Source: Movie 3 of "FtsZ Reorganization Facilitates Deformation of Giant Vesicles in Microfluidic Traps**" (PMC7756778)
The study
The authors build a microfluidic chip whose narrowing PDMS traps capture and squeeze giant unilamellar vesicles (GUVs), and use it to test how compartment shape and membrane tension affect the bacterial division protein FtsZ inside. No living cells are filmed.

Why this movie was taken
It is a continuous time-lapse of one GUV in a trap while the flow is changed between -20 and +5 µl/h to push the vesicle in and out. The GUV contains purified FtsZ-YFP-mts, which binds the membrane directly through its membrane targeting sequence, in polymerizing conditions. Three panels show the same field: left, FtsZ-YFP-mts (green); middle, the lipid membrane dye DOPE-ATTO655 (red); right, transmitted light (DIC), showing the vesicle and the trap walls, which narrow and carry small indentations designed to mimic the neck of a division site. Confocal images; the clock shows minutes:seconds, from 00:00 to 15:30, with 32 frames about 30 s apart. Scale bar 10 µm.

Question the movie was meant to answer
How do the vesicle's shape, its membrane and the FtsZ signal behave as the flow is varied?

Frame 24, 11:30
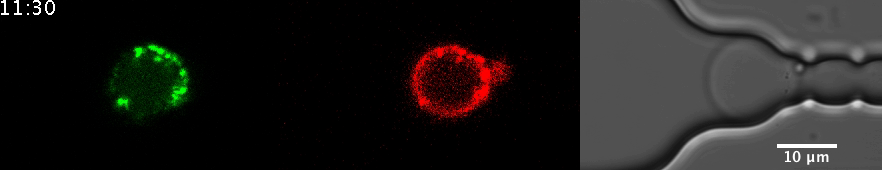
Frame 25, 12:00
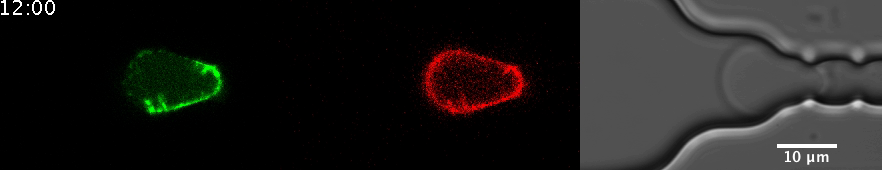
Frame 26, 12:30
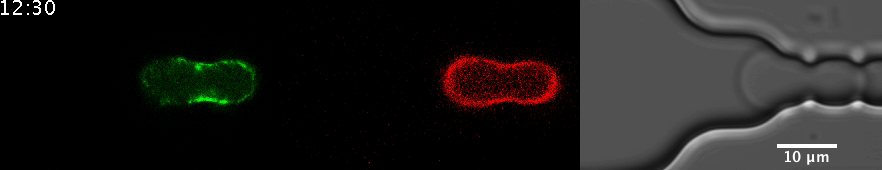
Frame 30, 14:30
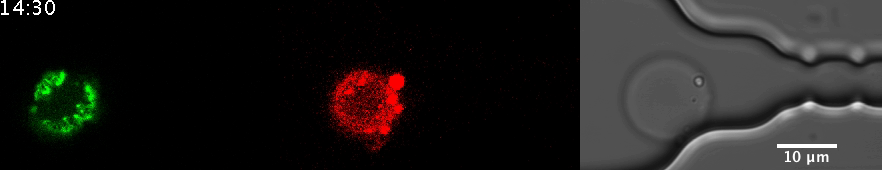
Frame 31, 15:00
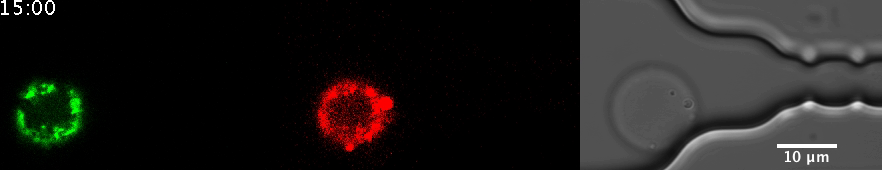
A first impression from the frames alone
Short parallel FtsZ bars across the rear bulb could be circumferential hoops rather than small rings. Seen: the continuous upper FtsZ line at 13:00 becomes regular short bars a little over 1 µm apart at 13:30. They run inward from the rim, roughly across the long axis. By 14:00 faint transverse texture and small outlines cross the bulb, while lipid shows no matching stripes. The notes read these as bundling or curling into rings. Inference: filaments or bundles wrapped around the elongated body would give the same bars in a section grazing the sloping membrane. Such an array would be closer to the geometry of a dividing cell than packed small rings. The lipid and FtsZ signal inside the bulb rises in the same frame, so a grazing section is likely.

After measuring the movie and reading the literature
FtsZ bars across a squeezed vesicle: already reported
In one frame, as one squeezed vesicle starts to slip back, its smooth line of the division protein FtsZ is replaced by four short bars running inward from the rim; crosswise wrapping of FtsZ in squeezed vesicles is the source paper's own main result, and this movie cannot tell whether these bars are pieces of such hoops or the first small rings.

What is missing comes first: nobody imaged this vesicle's surface at 13:30, so whether the bars are hoops or young rings cannot be decided from the movie.

FtsZ builds the ring that divides bacteria. Here it sits on the inner membrane of a vesicle squeezed into a rod. The first reader saw short FtsZ bars on the rear bulb and proposed that they are parts of filaments wrapped around the rod, not small rings.

The bars are there, once. At 13:00 the upper rear rim carries an almost unbroken FtsZ line. At 13:30 it has four bars 1.0-1.7 µm apart, about 0.7-1.2 µm long, across the long axis and stronger than lipid or lumen texture. One rule applied to every squeezed frame finds them in 1 of 20 frames, before 1 of 4 releases, and never in lipid; the rule was made after seeing them. 'Regular' overstates four bars. The stripes said to cross the bulb at 14:00 are too weak to accept.

At the same step interior lipid rises by about half and the outline narrows, as an off-centre section would give. The vesicle also shortens from 21.2 to 20.0 µm, so confinement was probably loosening (inference). By 14:30 it is round with clumped FtsZ.

Movie 1 gives a surface view of one other vesicle. While squeezed, its FtsZ runs mostly crosswise, more so than lipid texture in 20 of 20 frames; after release the difference disappears. Closed rings appear at the rear edge while crosswise filaments persist. So wrapping and rings coexist at the start of release, and our bars could be either. I put them at even odds. Movie 2 shows no bars, but its sections cannot test the idea.

Some evidence goes against hoops: bars on one side only, absent in three of four holds, and slightly long for a hoop section. The paper's own Fig. 2a, 3a and S9 also show mixed directions.

The main reading is not new. The paper's abstract reports short-axis alignment, its text compares it to the Z-ring, Fig. S7 plots 2111 filament angles, Fig. 3d draws hoops becoming rings, and Fig. S12d shows short crosswise filaments reaching in from the rim. The nearest other papers opened are PMC8175707 and PMC4383033.

Whether hoops break into rings in place is open. One event in single sections every 30 s cannot decide it; fast surface imaging during slow release could.

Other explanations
1. Nascent micrometre rings or cones, only walls in focus (about 45%). For: appear as confinement loosens; in the one release seen at the surface in Movie 1, rings appear first at the rear rim (frames 20-21); hooked outlines at 14:00. Against: straight parallel crosswise bars, no lipid protrusion at 13:30.

2. Noise or compression (under 5%). For: one strip of 40, four bars, rule set afterwards, liberal null. Against: bar peaks 101-139 over gaps of about 40-58 counts; 0 of 40 lipid strips pass.

3. Focus change alone, the same filaments at another height (overlaps the hoop reading). For: interior lipid rises, outline narrows. Against: length falls too; interior lipid also climbs through an earlier hold (frames 9-14, 21 to 48) without bars.

4. Bundles peeling off the membrane (about 5%). For: bars point inward. Against: the protein is membrane-anchored and Movie 1 shows surface filaments.

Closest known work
PMC7756778 (source, opened) is nearest: same system, alignment quantified, Fig. S12d close to the bars seen here, Z-ring comparison made. Left as new: only that one vesicle shows four such bars in one frame at the start of loosening.

PMC8175707 (opened at passages): FtsZ-YFP-mts outside GUVs forms rings and cones on deflation and helices on pulled tubes; other side of the membrane, no squeezing.

PMC4383033 (opened at passages): FtsA-FtsZ filaments ring small liposomes (cryotomography); much smaller, not squeezed.

PMC5854468 (opened at passages): MreB aligns along greatest membrane curvature; different protein, same principle.

PMC7527988 (abstract only): FtsA-FtsZ rings constrict liposome necks.

The paper also cites earlier FtsZ alignment in elongated lipid-coated containers and liposomes, and a contrary case, long-axis alignment of unanchored FtsZ in droplets (cited works not opened).

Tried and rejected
Whole rear-bulb structure tensor: values of 0.05-0.10 in unrelated frames, not diagnostic. Peak spacing along a wide ridge average: blended rim and gap and gave other peaks in frame 28 (158, 169, 179, 186, 193), replaced by an outline-aligned strip. Row-shuffle significance: too liberal, lipid passes. Column coherence alone: not specific. Search for repeats before the other 3 releases with one rule: none. First red bounding boxes were contaminated and not used. The paper's filament-angle measurement cannot be repeated on Movie 3's single sections.

